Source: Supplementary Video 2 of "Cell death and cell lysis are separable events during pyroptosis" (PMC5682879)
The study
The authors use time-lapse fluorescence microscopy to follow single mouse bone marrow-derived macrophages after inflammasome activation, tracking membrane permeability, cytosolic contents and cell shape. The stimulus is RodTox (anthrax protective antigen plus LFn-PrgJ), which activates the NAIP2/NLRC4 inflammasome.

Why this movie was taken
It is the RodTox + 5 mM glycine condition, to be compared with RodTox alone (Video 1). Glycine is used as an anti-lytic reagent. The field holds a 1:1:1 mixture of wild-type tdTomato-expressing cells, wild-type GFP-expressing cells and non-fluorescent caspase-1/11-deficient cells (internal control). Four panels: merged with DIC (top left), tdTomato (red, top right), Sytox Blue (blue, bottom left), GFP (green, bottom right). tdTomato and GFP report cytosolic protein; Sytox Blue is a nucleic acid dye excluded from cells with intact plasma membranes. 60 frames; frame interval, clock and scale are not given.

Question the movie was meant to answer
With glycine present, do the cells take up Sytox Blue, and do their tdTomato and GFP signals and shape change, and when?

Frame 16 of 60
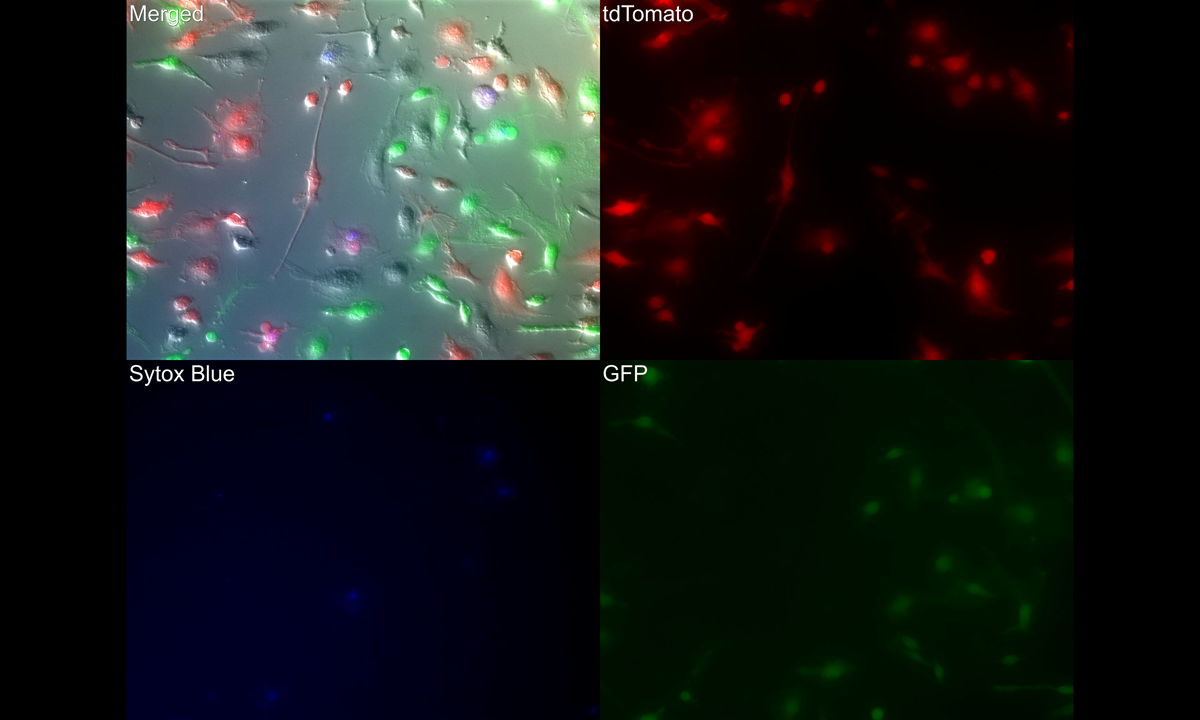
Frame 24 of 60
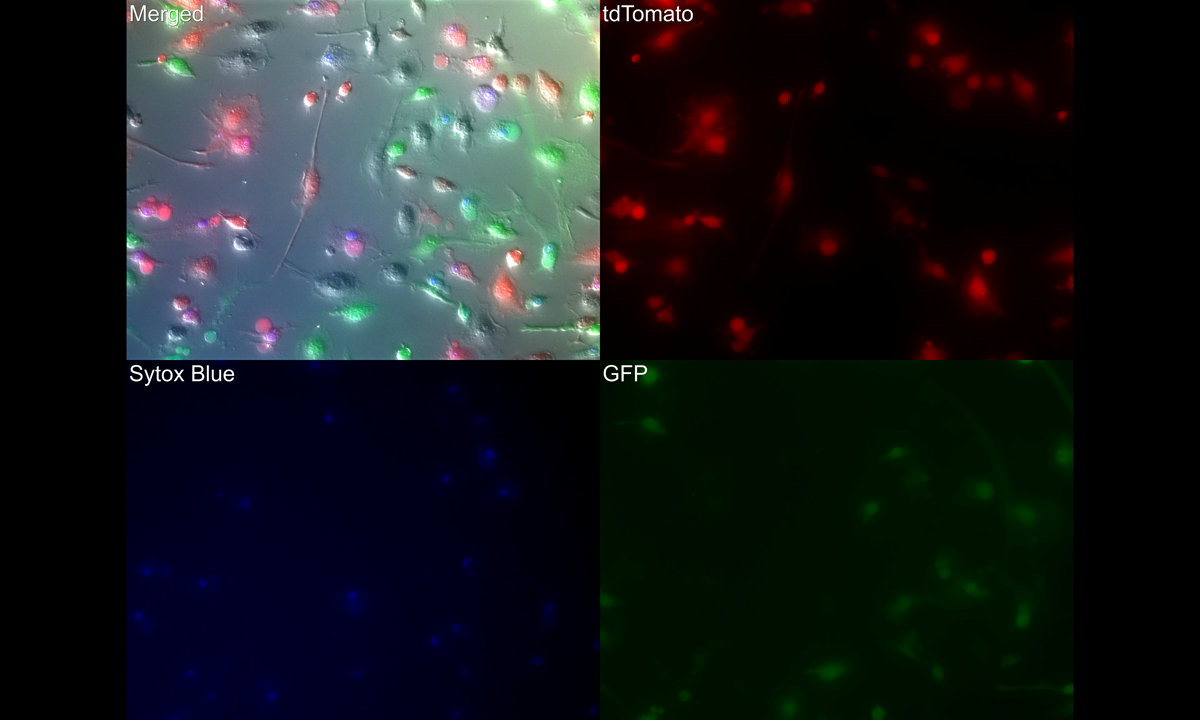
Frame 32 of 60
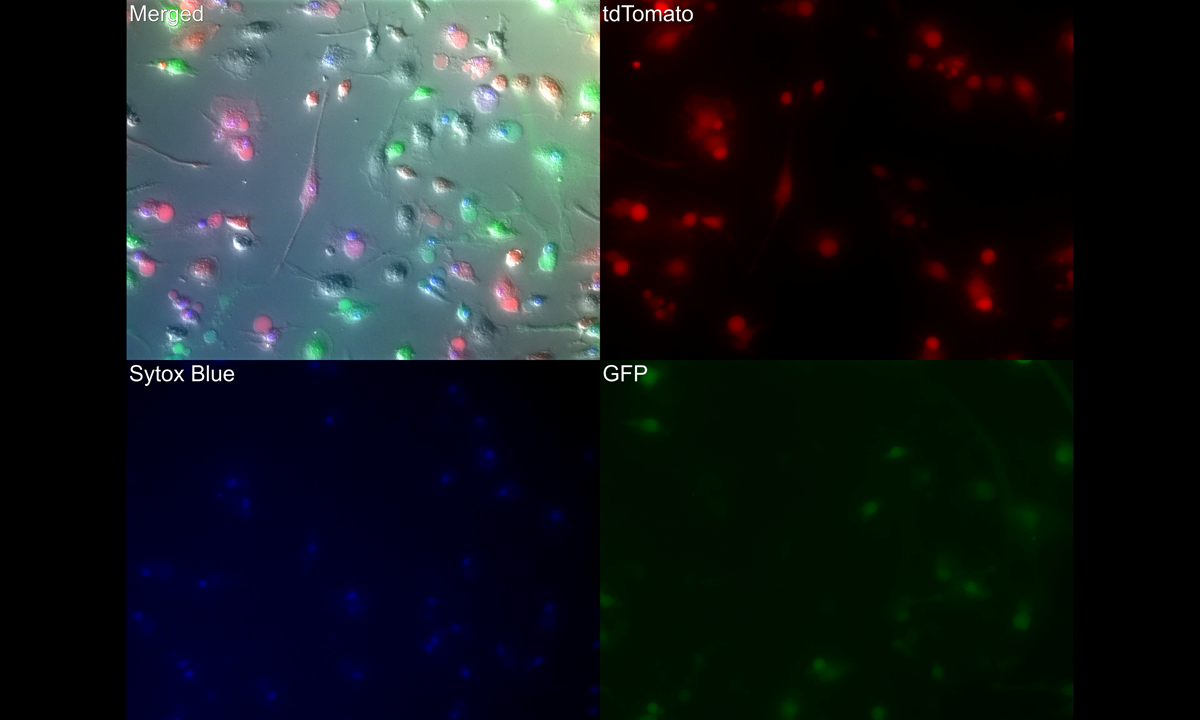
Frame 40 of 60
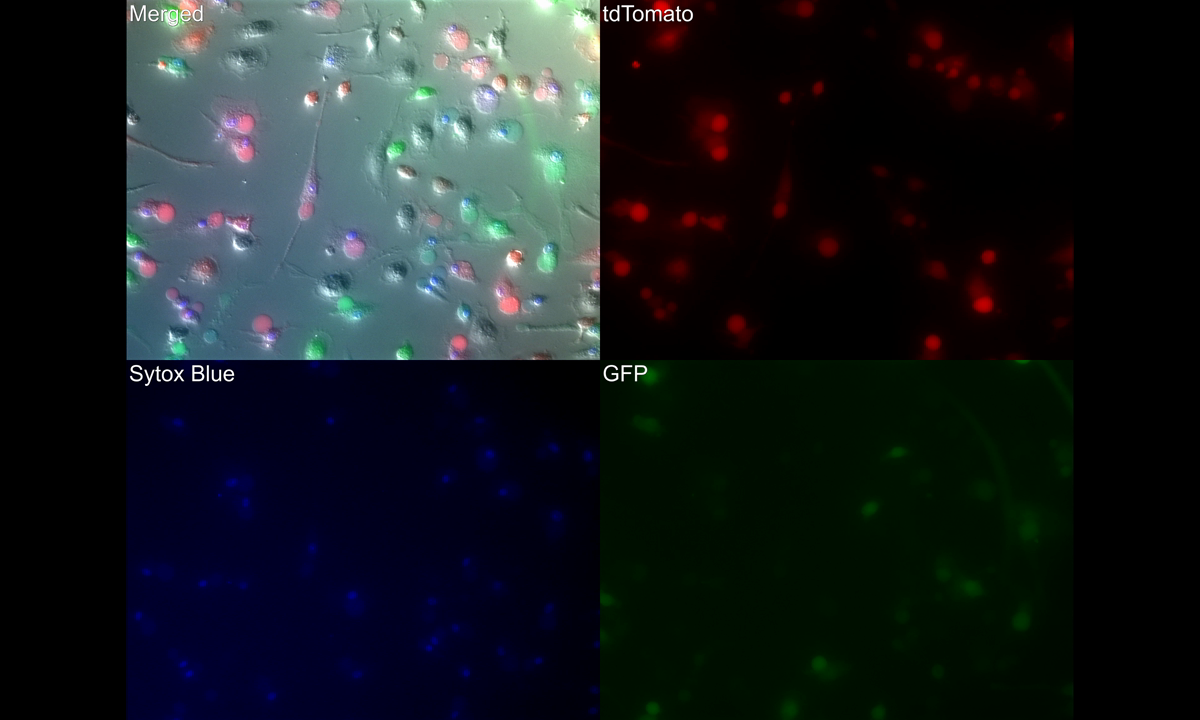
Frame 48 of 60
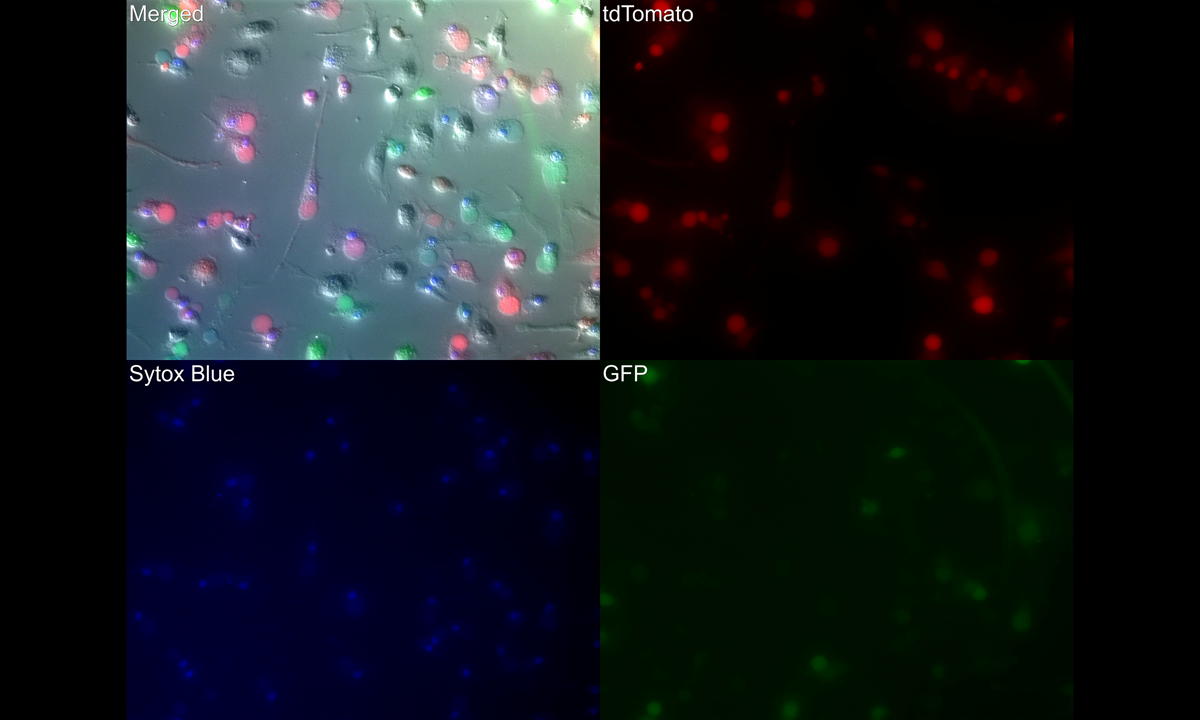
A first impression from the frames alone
GFP fades after dye entry much more than tdTomato although balloons of both kinds stay round. Seen: the first stained GFP cell keeps an intact, enlarging balloon while its GFP falls, and many other GFP cells dim; most tdTomato spheres remain visible to the end. Unstained GFP cells stay bright, which argues against bleaching. Established knowledge: GFP is about half the mass of tdTomato and is more sensitive to acid. Inference: glycine-treated membranes might be size-selective for protein, or GFP might be quenched by a pH change rather than lost. Cell-line and display differences remain possible.

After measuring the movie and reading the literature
Small fluorescent protein fades faster than larger one
In one movie of glycine-treated dying macrophages, GFP signal falls soon after the membrane becomes porous in most cells while the roughly twice-as-large tdTomato fades slowly, a difference the authors already plotted and attributed to pore size.

What cannot be settled comes first. The two proteins sit in different cells from different mouse lines, and no movie has a pH sensor, released protein or both proteins in one cell. The cause of the difference is therefore untested here. No other movie has both proteins with glycine, so repetition is untestable too.

In pyroptosis gasdermin D makes the plasma membrane porous, and the cell normally bursts minutes later. Glycine holds off the bursting. The first reader noticed that GFP faded from such cells more than tdTomato.

That is seen. Ten frames after dye entry, 10 of 15 GFP cells had fallen below 0.70 of their earlier signal, against 1 of 21 tdTomato cells; medians are 0.53 and 0.91. Neighbours of both colours in the right half behave the same way. The first stained GFP cell ends at 0.16 while its balloon grows. Five of 15 GFP cells do not follow by that time, and two have lost nothing.

Fading does not explain GFP loss: all 15 stained GFP cells lost signal faster than unstained GFP cells in the same frames, with shared controls and some mild fading in individual unstained cells. tdTomato is less clear. Tracked against unstained cells it shows no excess loss (9 of 21 faster, p=0.71). Against its own earlier slope it shows none that is significant in a 20-px disc (13 of 21, p=0.10) but does in a 15-px disc (17 of 21, p=0.002). So I do not claim that tdTomato stays in; some leakage and some fading both fit. With either disc GFP speeds up more than tdTomato at dye entry (p<0.001).

Without glycine both proteins collapse, and GFP is not the faster (13 tdTomato and 16 GFP cells). The contrast belongs, in these two movies, to the porous but unburst state.

The best explanation, inferred, is easier escape of the smaller protein through gasdermin pores. Differences between strains and acid quenching remain possible.

The source paper already says so: GFP loss 'proceeds more rapidly than tdTomato loss in the presence of glycine', attributed to diffusion through the pores and plotted in Supplementary Figure S2. Its pooled Figure 2 shows a milder contrast than this movie. I have now seen all six figures and both supplements. PMC10611922 finds no size limit to release, which compares with the movie without glycine. Nothing is left as new beyond cell-to-cell variation in GFP loss, seen in one movie.

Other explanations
(a) GFP quenching by acid, about 0.08. For: GFP is acid-sensitive (established). Against: a porous cell should approach the pH of the medium (inference), and 0.16 remaining would need strong acid. Not tested. (b) Differences between mouse lines (pore number, expression, caspase-1 activity), about 0.13. For: separate donors and lines. Against: both collapse in Video 1, although that is set by lysis and says little about pores. (c) Bleaching or display scaling, under 0.02 for the GFP excess; for tdTomato, fading is a large part of the decline, share unresolved. (d) Position, swelling dilution or focus, about 0.03: integrated signal and the right-half test argue against; focus was not measured. (e) Rupture of GFP cells only, low: balloons intact in the five inspected, not checked in all 15; paper reports low LDH release with glycine.

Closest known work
Nearest: PMC5682879 (source, opened): same finding, same explanation; nothing of the finding is left as new. PMC10611922 (opened, passages): RAW-ASC cells release proteins without size restriction even early; the passages returned do not describe glycine, so it compares with Video 1, not with this movie. PMC9754625 (opened, passages; abstract): glycine blocks NINJ1 clustering and rupture, consistent with intact balloons; no comparison of two cytosolic proteins in the passages read. PMC8748731 (abstract only): pores are dynamically gated, which might bear on slow-leaking cells; not tested.

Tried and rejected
Bleaching of GFP as the main cause; position; disc size for the colour contrast; drift; a general faster loss of GFP (not seen without glycine). My claim that tdTomato does not leak was rejected: results depend on the disc, and tracked discs can slip to bright neighbours. Injecting an extra tdTomato loss of 0.005 per frame into the 20-px data gave p=0.004, but it adds to a real excess of 0.006, so it is not a clean detection limit. A 4-level GFP haze around the first GFP cell in frame 14 alone was not pursued.

